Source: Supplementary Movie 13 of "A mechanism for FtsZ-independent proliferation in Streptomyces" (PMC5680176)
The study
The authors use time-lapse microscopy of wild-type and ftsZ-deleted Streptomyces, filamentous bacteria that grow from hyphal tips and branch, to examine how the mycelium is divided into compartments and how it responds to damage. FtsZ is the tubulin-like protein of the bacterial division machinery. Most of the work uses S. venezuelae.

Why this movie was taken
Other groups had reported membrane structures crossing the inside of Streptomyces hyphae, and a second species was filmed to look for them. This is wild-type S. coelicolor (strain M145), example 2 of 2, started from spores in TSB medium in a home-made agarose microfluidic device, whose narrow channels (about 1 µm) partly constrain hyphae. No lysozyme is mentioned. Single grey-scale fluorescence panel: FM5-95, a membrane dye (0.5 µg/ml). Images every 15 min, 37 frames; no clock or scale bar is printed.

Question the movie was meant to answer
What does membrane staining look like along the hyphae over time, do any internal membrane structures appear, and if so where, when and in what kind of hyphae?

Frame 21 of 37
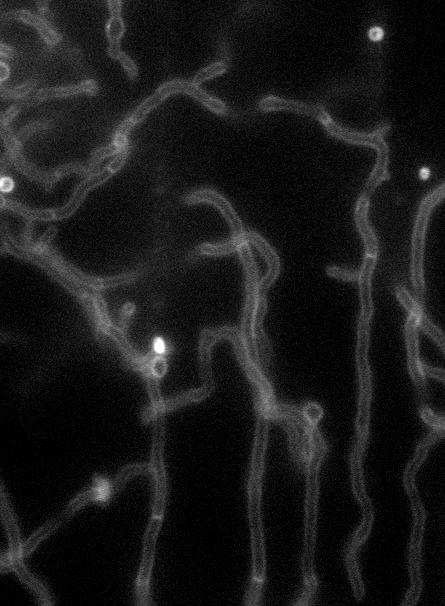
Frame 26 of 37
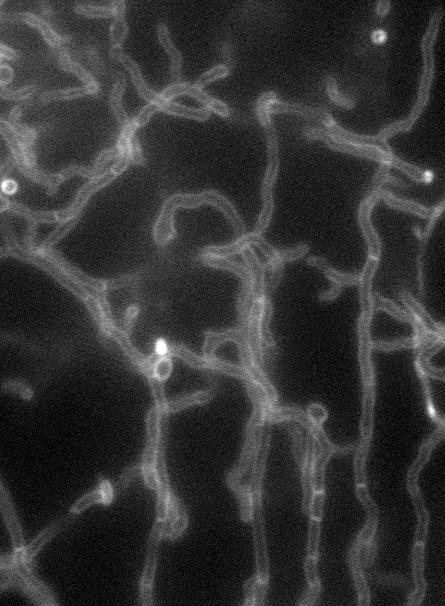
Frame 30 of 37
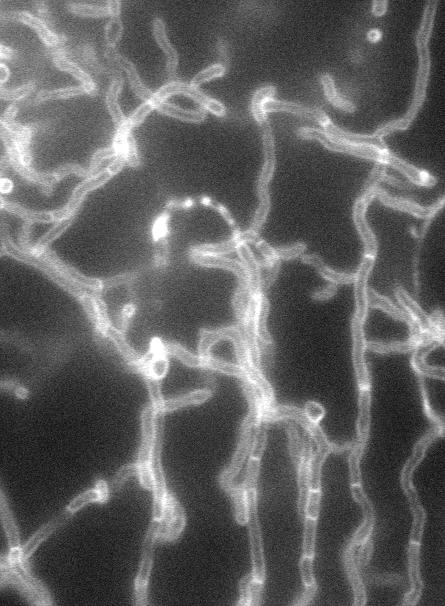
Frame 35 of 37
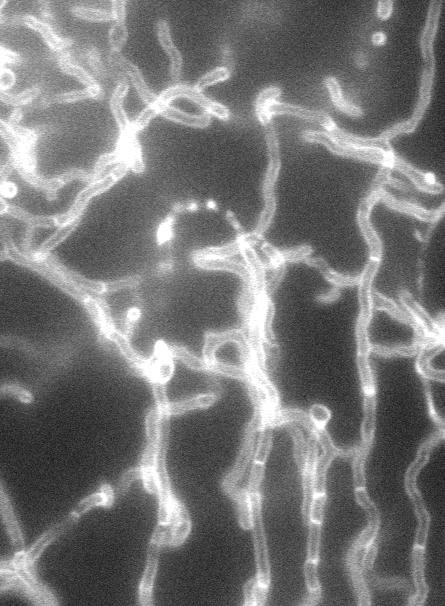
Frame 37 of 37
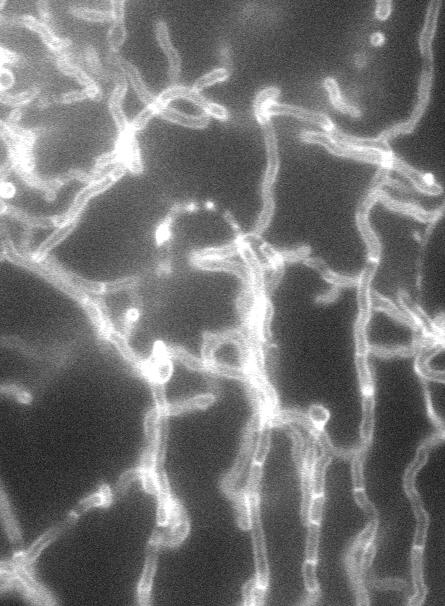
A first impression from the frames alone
A thick, lasting membrane patch forms in an intact hypha as extension stops. Seen: a transverse patch thicker than ordinary bands develops over frames 27-28 and persists, while thin bands in the same hypha stay thin under the same staining increase and the hypha keeps its width. Inference: excess membrane beside a septum, two very close partitions, or a tilted septum. Its timing at the arrest makes a stress-linked membrane assembly plausible. It is the best candidate here for internal membrane that is not an ordinary septum.

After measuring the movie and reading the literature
Thick patch sits where two hyphae overlap
A bright, thick membrane patch that seemed to form inside one bacterial filament appears at the spot where a second filament seems to have grown along the first and stopped, so it is probably an ordinary cross-wall seen together with that second filament's end.

No z-stack, wall label or FtsZ label exists for this movie, so the decisive test cannot be run, and the case is one patch in one movie.

A thick membrane patch inside a living hypha would matter, because the source paper says such accumulations accompany lysis. The patch is there from frame 28 to 37 and ends as the widest of 8 bands measured, about 10 px against 3.5-6.5 px for the other 7. Growth does stop abruptly between frames 26 and 27.

The assumption of a single hypha probably fails. A step in brightness advances along the hypha from the branched region above, reaching y=365 in frame 25 and 395 in frame 26, and halting by 400-403 when all growth stops. Behind it the outline broadens from about 14-15 to 17-18 px; ahead of it, width is unchanged. A visible tip creeping along another hypha in the same frames serves as a control: it raises the cross-section signal station by station in the same way, by 14-16 units against 8-11 here. A second hypha growing over or under the first is therefore likely (87%). It is inferred: its outline is not resolved, the added light is less than in the control, it has several peaks after frame 26, and a scaling-model residual did not discriminate.

The band appears in frame 28, one frame after arrest, within about 10 px of the stopped front. At birth it is 4-5.5 px wide by the method applied to all bands, inside the 3-5.5 px of the other 7; two other methods put it slightly wider than normal. Other stopped tips carry no bright cap, so an ordinary septum in one of the two hyphae is the simplest reading.

The later thickening is only partly explained. Clipping a brightened frame 29 gives 9.8 px, but two other near-saturated bands stayed narrow, and widening to 6-7.7 px in frames 30-31 precedes most clipping. A second septum in the other hypha could do this; so could real membrane build-up, which I put at about 6%.

In Movie 12, 2 of 3 septa became 9-13 px blocks exactly when an adjoining compartment lysed; the intact one stayed at 3-4 px, in line with the paper. Movies 5 and 8 could not test it. Supplementary Fig. 3 shows thin septa only in wild type, while Supplementary Fig. 4 has a few broad bands in intact-looking hyphae.

A stress-linked membrane assembly is not supported. Published cross-membranes rest on electron microscopy and FRAP, which one wide-field band at an apparent overlap cannot match.

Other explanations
1. Excess internal membrane or a stress-linked assembly in one intact hypha. For: some real widening before clipping (frames 30-31); unique among 8 bands. Against: overlap signature; normal width at birth; all 7 other bands in the same arrested field do not thicken comparably. About 7%.
2. Two close septa, one in each stacked hypha or both in one. For: widening is towards the overlapped side, late profile has a shoulder. Against: not resolved, saturated. About 12%; compatible with the overlap.
3. One tilted septum. Against: should be wide from the start. About 3%.
4. A dye-uptake step in one compartment bounded by a septum, no second hypha. For: the septum lies near the step; a neighbour lyses at 24->25; the added light is less than one full hypha and multi-peaked later. Against: the front passed 325, 365 and 395 before any band was visible and width increased. About 8%.
5. Lysis of an adjoining compartment, as at 2 of 3 Movie 12 septa. Against: walls intact on both sides. About 3%.
6. Pure saturation. Can reproduce about 10 px, but 2 near-saturated control bands did not widen. Contributory only.

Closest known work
PMC5680176 (source; opened) is nearest: same movie; reports membrane accumulations only with lysis. Differs: this site shows no lysis, and two hyphae appear to overlap.
PMC4990651 (opened, passages): S. coelicolor stained with FM4-64/FM5-95 shows sharp cross-membranes and large stained spots, with cryo-CLEM. Same: broad stained spots in hyphae. Differs: early growth on solid medium; no time course of one patch at growth arrest in the passages read.
PMC4909990 (opened, passages): cross-membrane assemblies by cryo-CLEM/tomography; FRAP in FM5-95-stained S. coelicolor shows membranes that do or do not pass GFP. Differs: structural evidence, where this is one wide-field band at an apparent overlap.
Left as new: nothing established; only an unexplained modest widening of one septum.
PMC8748795 and PMC9823044: abstracts only.

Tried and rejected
Single-hypha reading: disfavoured by the advancing step, the width gain and the positive control. Scaling-model residual: did not discriminate frame 26 from control frames (0.262 against 0.265), so it gives no support. Threshold-width and integral measure: control bands drifted widely, discarded. Bright tip caps as sole cause: other arrested tips lack them. Saturation as sole cause: 2 near-saturated control bands stayed narrow. Splicing or repeats: no identical successive frames. Drift step of about 5 px at 31->32: corrected by registration.

